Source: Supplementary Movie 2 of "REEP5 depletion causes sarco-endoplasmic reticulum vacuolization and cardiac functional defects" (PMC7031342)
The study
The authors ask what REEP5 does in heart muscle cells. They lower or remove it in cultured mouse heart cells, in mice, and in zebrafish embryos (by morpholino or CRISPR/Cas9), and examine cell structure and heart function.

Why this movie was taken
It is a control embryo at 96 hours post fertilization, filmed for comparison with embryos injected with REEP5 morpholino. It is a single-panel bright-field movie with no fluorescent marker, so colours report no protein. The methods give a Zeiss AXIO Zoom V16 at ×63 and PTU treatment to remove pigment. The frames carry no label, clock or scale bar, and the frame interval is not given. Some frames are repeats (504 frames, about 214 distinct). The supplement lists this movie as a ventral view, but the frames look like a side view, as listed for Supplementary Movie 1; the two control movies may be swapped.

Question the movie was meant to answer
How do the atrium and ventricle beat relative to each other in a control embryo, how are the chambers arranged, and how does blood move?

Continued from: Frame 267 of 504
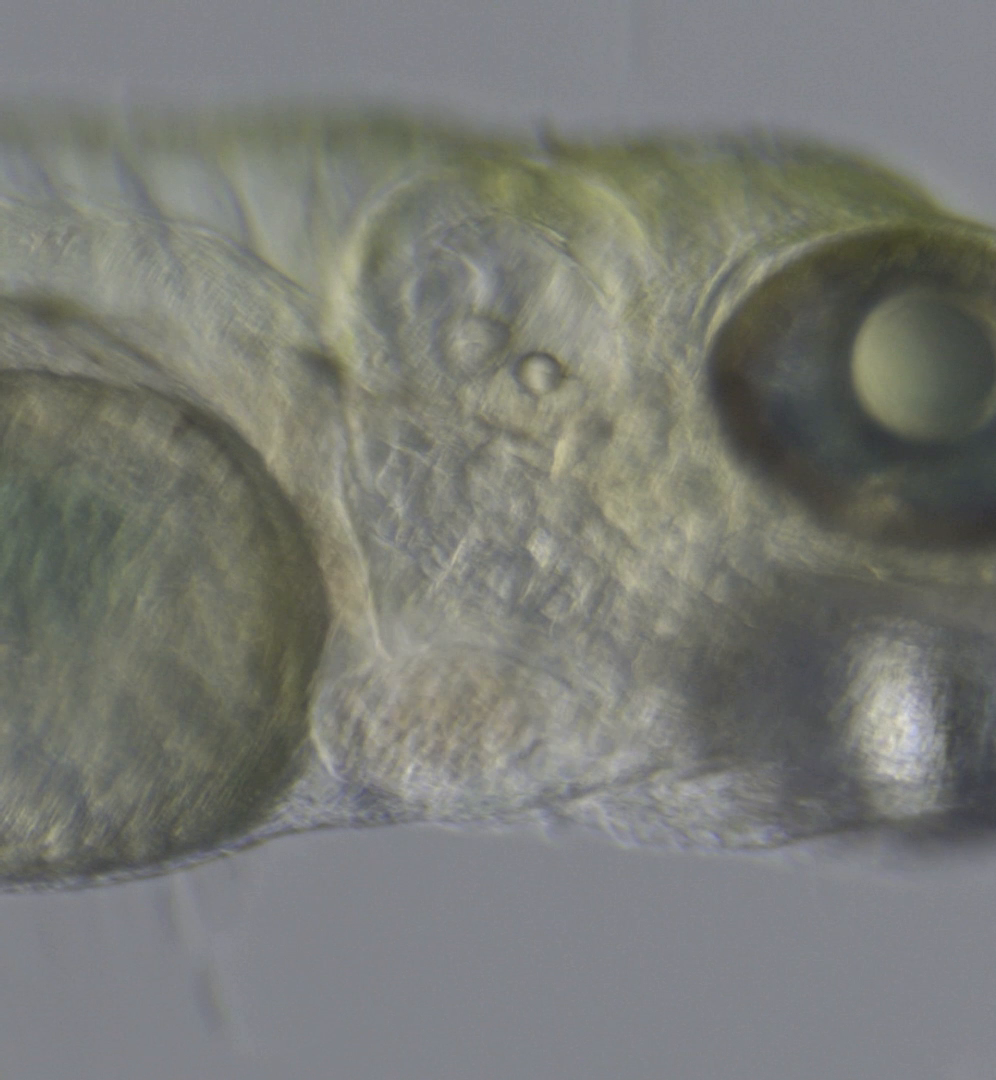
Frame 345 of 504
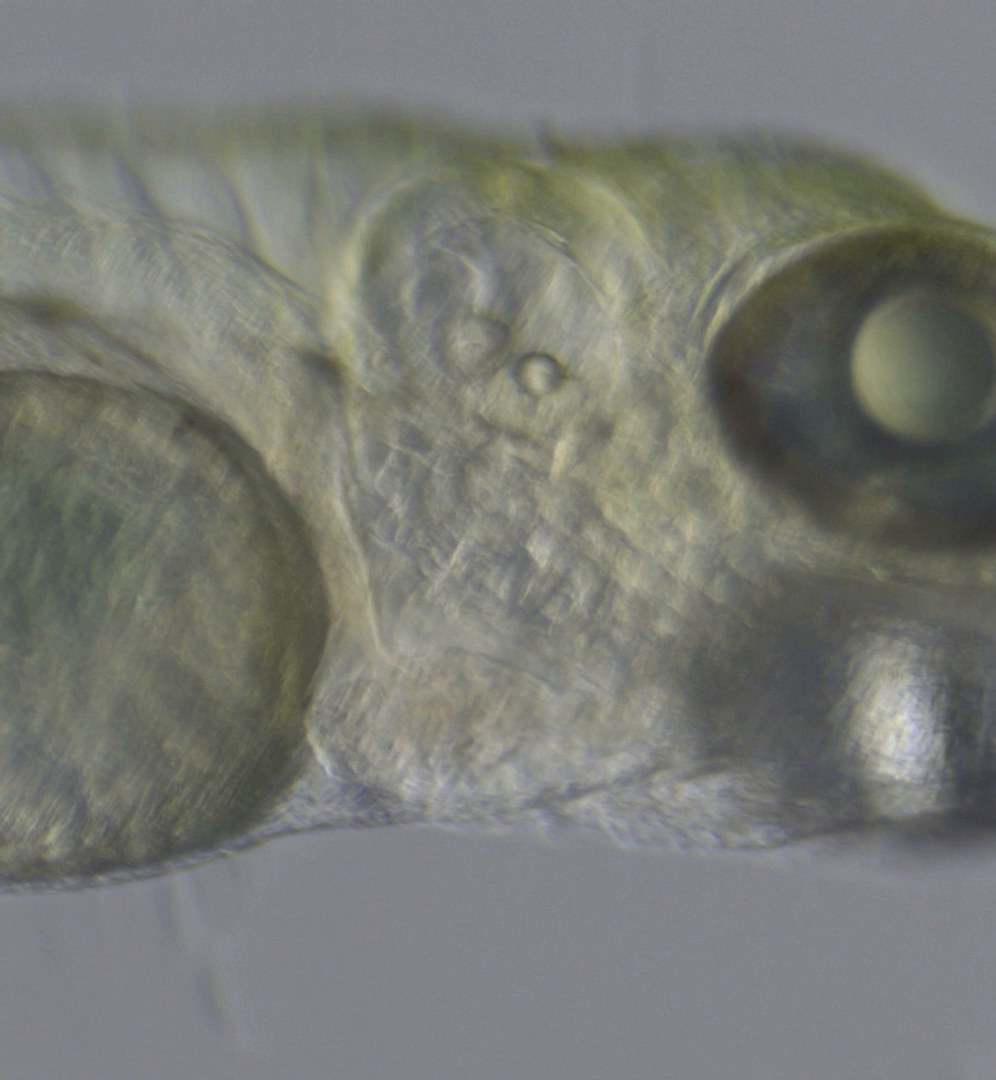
The heart keeps its established beat about five cycles later. The wall draws in to a similar depth and returns to the yolk, and no pericardial oedema has appeared. The current frame is paler than the last because of phase rather than loss of blood: the wall is still fully out, but the jaw-ward part has begun to empty and a faint tinted patch has appeared toward the jaw, so ejection has probably just begun before the yolk-facing wall moves in.

Once the wall has drawn in, its position barely changes while the blood mass beneath the venous mouth deepens in tint and bulges slightly dorsally. By the next image the wall has returned and the tint has thinned and spread. Blood gathering without further wall movement fits an atrium filling from the vein while the ventricle stays contracted, then emptying as it relaxes. Changing overlap between chambers could produce the same tint.

In this cycle the inward movement falls within one sampled step, so contraction speed cannot be read here. Atrioventricular delay still cannot be measured within a single beat.

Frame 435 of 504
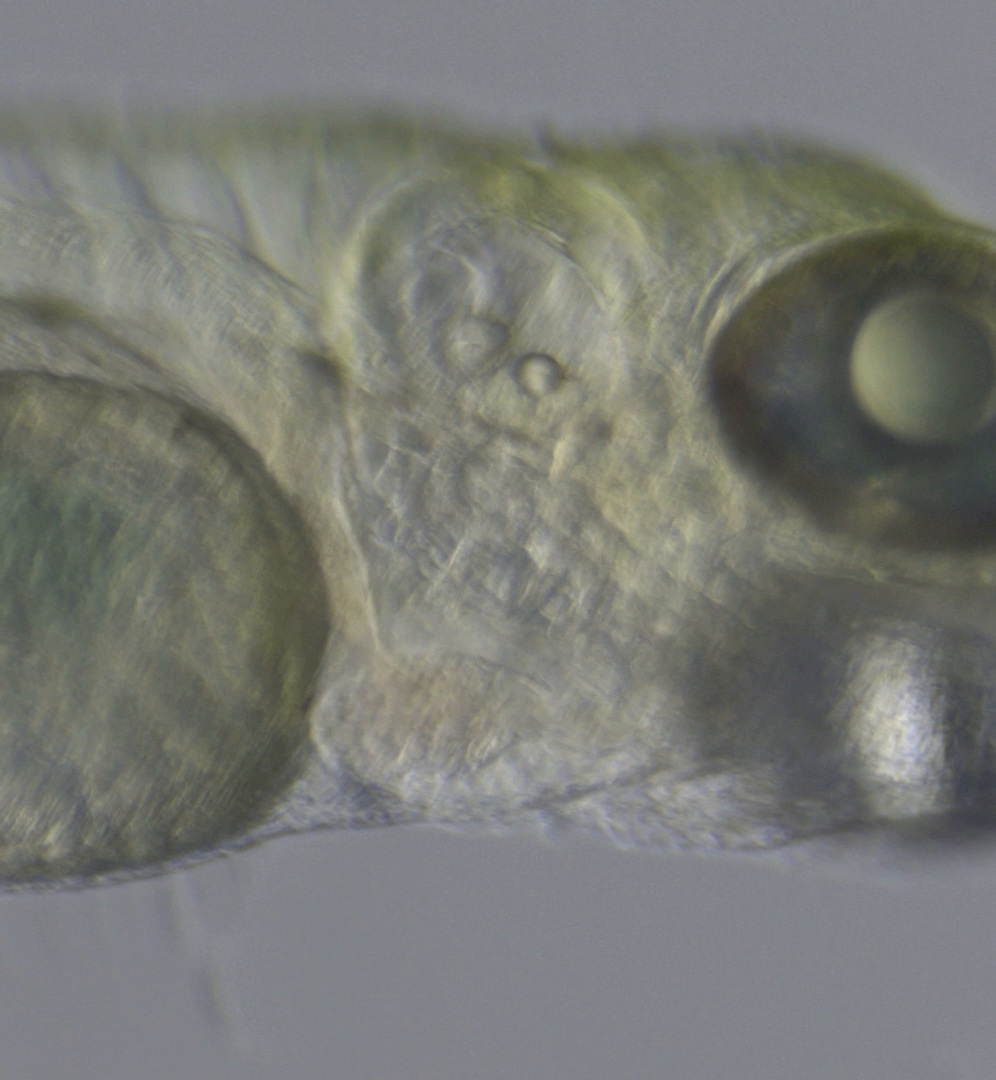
The heart still cycles normally about six beats later: its wall shortens to a similar depth and returns to the yolk, with the venous channel full and no obvious oedema. The current frame catches early ejection, with the yolk-facing wall just starting to leave its refilled position, so its deeper tint near the vein than at frame 345 reflects timing.

When the wall recoils here, blood forms a smooth-textured mass within a long oval, with a pale rim and a clear gap below the venous mouth. This fits a relaxing ventricle receiving blood as the dorsal atrium empties, the rim probably being myocardium and the smoothness fast flow blurred during exposure. Mottled tint then returns beneath the vein while the jaw-ward part pales and a faint patch appears toward the jaw. The pairing of jaw-ward paling with a new patch farther along fits early ejection into the outflow tract better than atrial emptying, because the vein-side region is gaining blood at that moment. The chamber border is still not seen, so these identities remain probable, and atrioventricular delay cannot be timed in one beat.

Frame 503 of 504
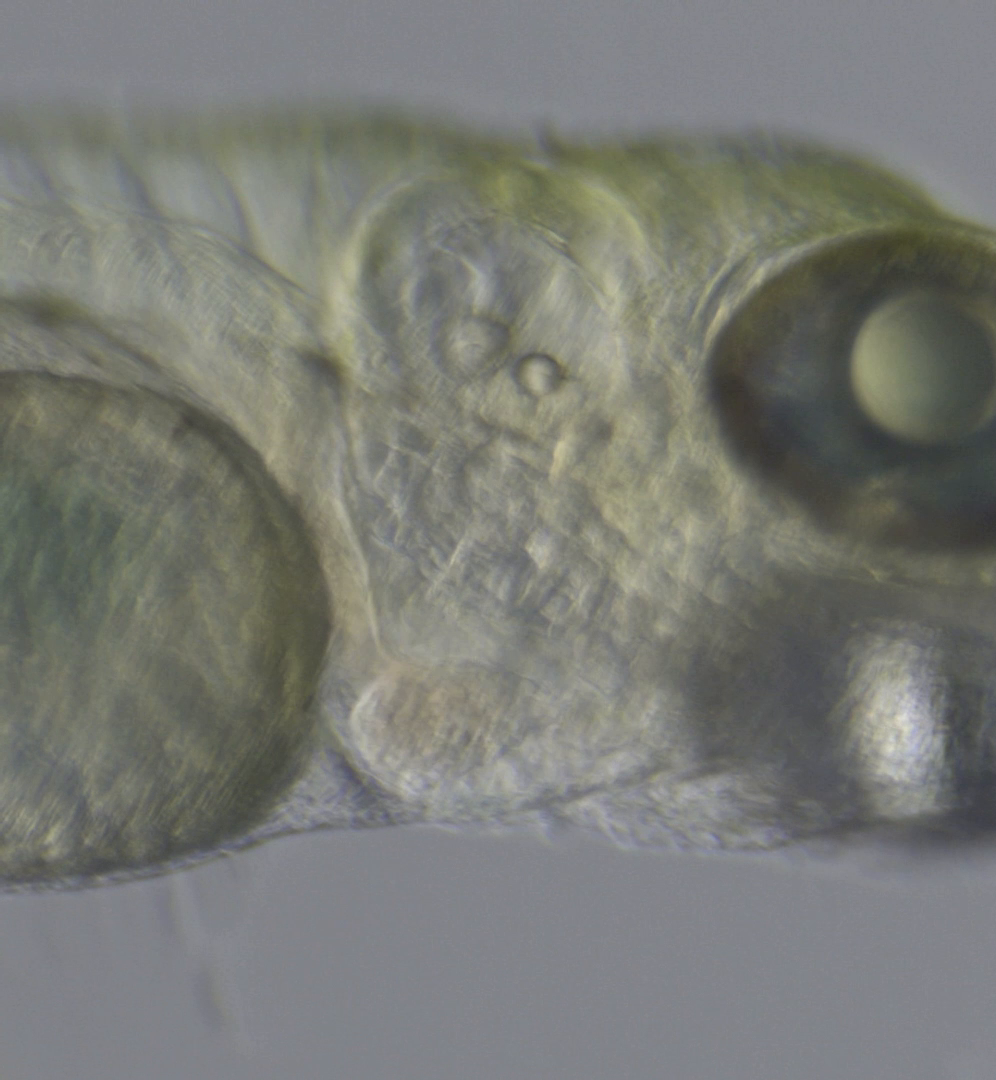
The heart ends the movie in contraction: its wall has again drawn in from the yolk, with mottled blood beneath the venous mouth. Depth and refilled position match earlier beats and no obvious oedema has appeared, so pumping held steady throughout.

This cycle repeats the order seen near frame 435. On recoil, blood pulls away from the venous mouth into a smooth central mass inside a pale rim; mottled blood then spreads back toward the vein, and a faint patch forms toward the jaw before the wall moves in. Probably the atrium empties into the relaxing ventricle, then refills during ventricular systole. As the wall contracts, the jaw-side patch fades, which weakens the idea of an atrium emptying into a jaw-side ventricle; the patch is probably blood entering the outflow tract.

Put together over about 33 beats, the vein-side part, the jaw-ward part and the jaw-side patch each peak in turn once per beat, and the first empties about a quarter of a beat before the second. The movie thus supports one atrial stroke for each ventricular stroke. With overlapping chambers, unseen valves and no frame interval, it gives neither absolute heart rate nor a delay in seconds. It is a structural and rhythmic baseline for REEP5 loss and does not itself measure SR function.

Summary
The control heart pumps with a steady, repeating stroke from frame 1 to frame 503. In zebrafish generally, inflow pacemaker cells start each beat, conduction slows at the atrioventricular canal (PMC7914448), the atrium fills the ventricle, and calcium released from and returned to the SR drives shortening and relaxation. Here the heart is refilled at frame 1, begins ejecting by frame 7 and is drawn in from the yolk by frame 11, with blood gathered beneath the probable common cardinal vein. The wall then recoils and blood spreads further into the heart. Frames 97, 345 and 435 catch early ejection, before the yolk-facing wall has moved far, and frame 503 again shows contraction. About 33 beats pass, roughly 15 frames apart, with no obvious missed beat; the yolk-facing wall travels about a fifth of the filled heart's length, equally early and late. The pericardium shows no obvious oedema. Function therefore looks stable, but frames have no time scale, only about 105 clearly different images exist (some three per beat), and calcium and REEP5 were not measured.

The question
The movie answers most of the question once many beats are compared. The dorsal part by the vein fills while the wall is drawn in (frames 11 and 503) and empties as it recoils. The jaw-ward part then fills and, about a quarter of a beat after the dorsal part empties, empties in turn, as a faint patch appears toward the jaw (frames 7, 97, 345). Each step occurs once per beat. This supports one-to-one beating of a dorsal atrium and a ventricle below it whose free end faces the yolk, with blood running from vein to atrium to ventricle to probable outflow tract. The lower vein pales as the dorsal part empties, so venous inflow probably pauses, or reverses briefly, during the atrial stroke. The atrioventricular border and valves are unseen, and overlap keeps the chamber identities probable. No absolute heart rate or delay in seconds can be established. The view may be partly ventral.

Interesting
Ventricular contraction may help fill the atrium. Blood gathers beneath the vein while the wall is drawn in (frames 11 and 503), possibly because shortening lowers pressure in the closed pericardial cavity. Confidence is low to moderate, since chamber overlap could mimic this. High-speed light-sheet imaging of labelled myocardium and red cells, before and after opening the pericardium, would test it.

The refilled heart takes two outlines: smoothly bowed at frame 1, near the end of filling, then more angular against the yolk at 97 and 345, as the jaw-ward part empties. The yolk-facing end moves slightly outward before it shortens. Early contraction near the outflow may push blood into that end, or the refilling atrium may press on it. The order is clear, the explanation uncertain; volume imaging of labelled ventricular muscle would show whether its two ends shorten at different times.

A thin line, probably pericardium, stays near the yolk as the heart pulls away (frames 11 and 503), so pericardial fluid probably redistributes each beat. I am moderately confident. Labelled pericardium and tracer beads would show this flow, and whether oedema alters it.

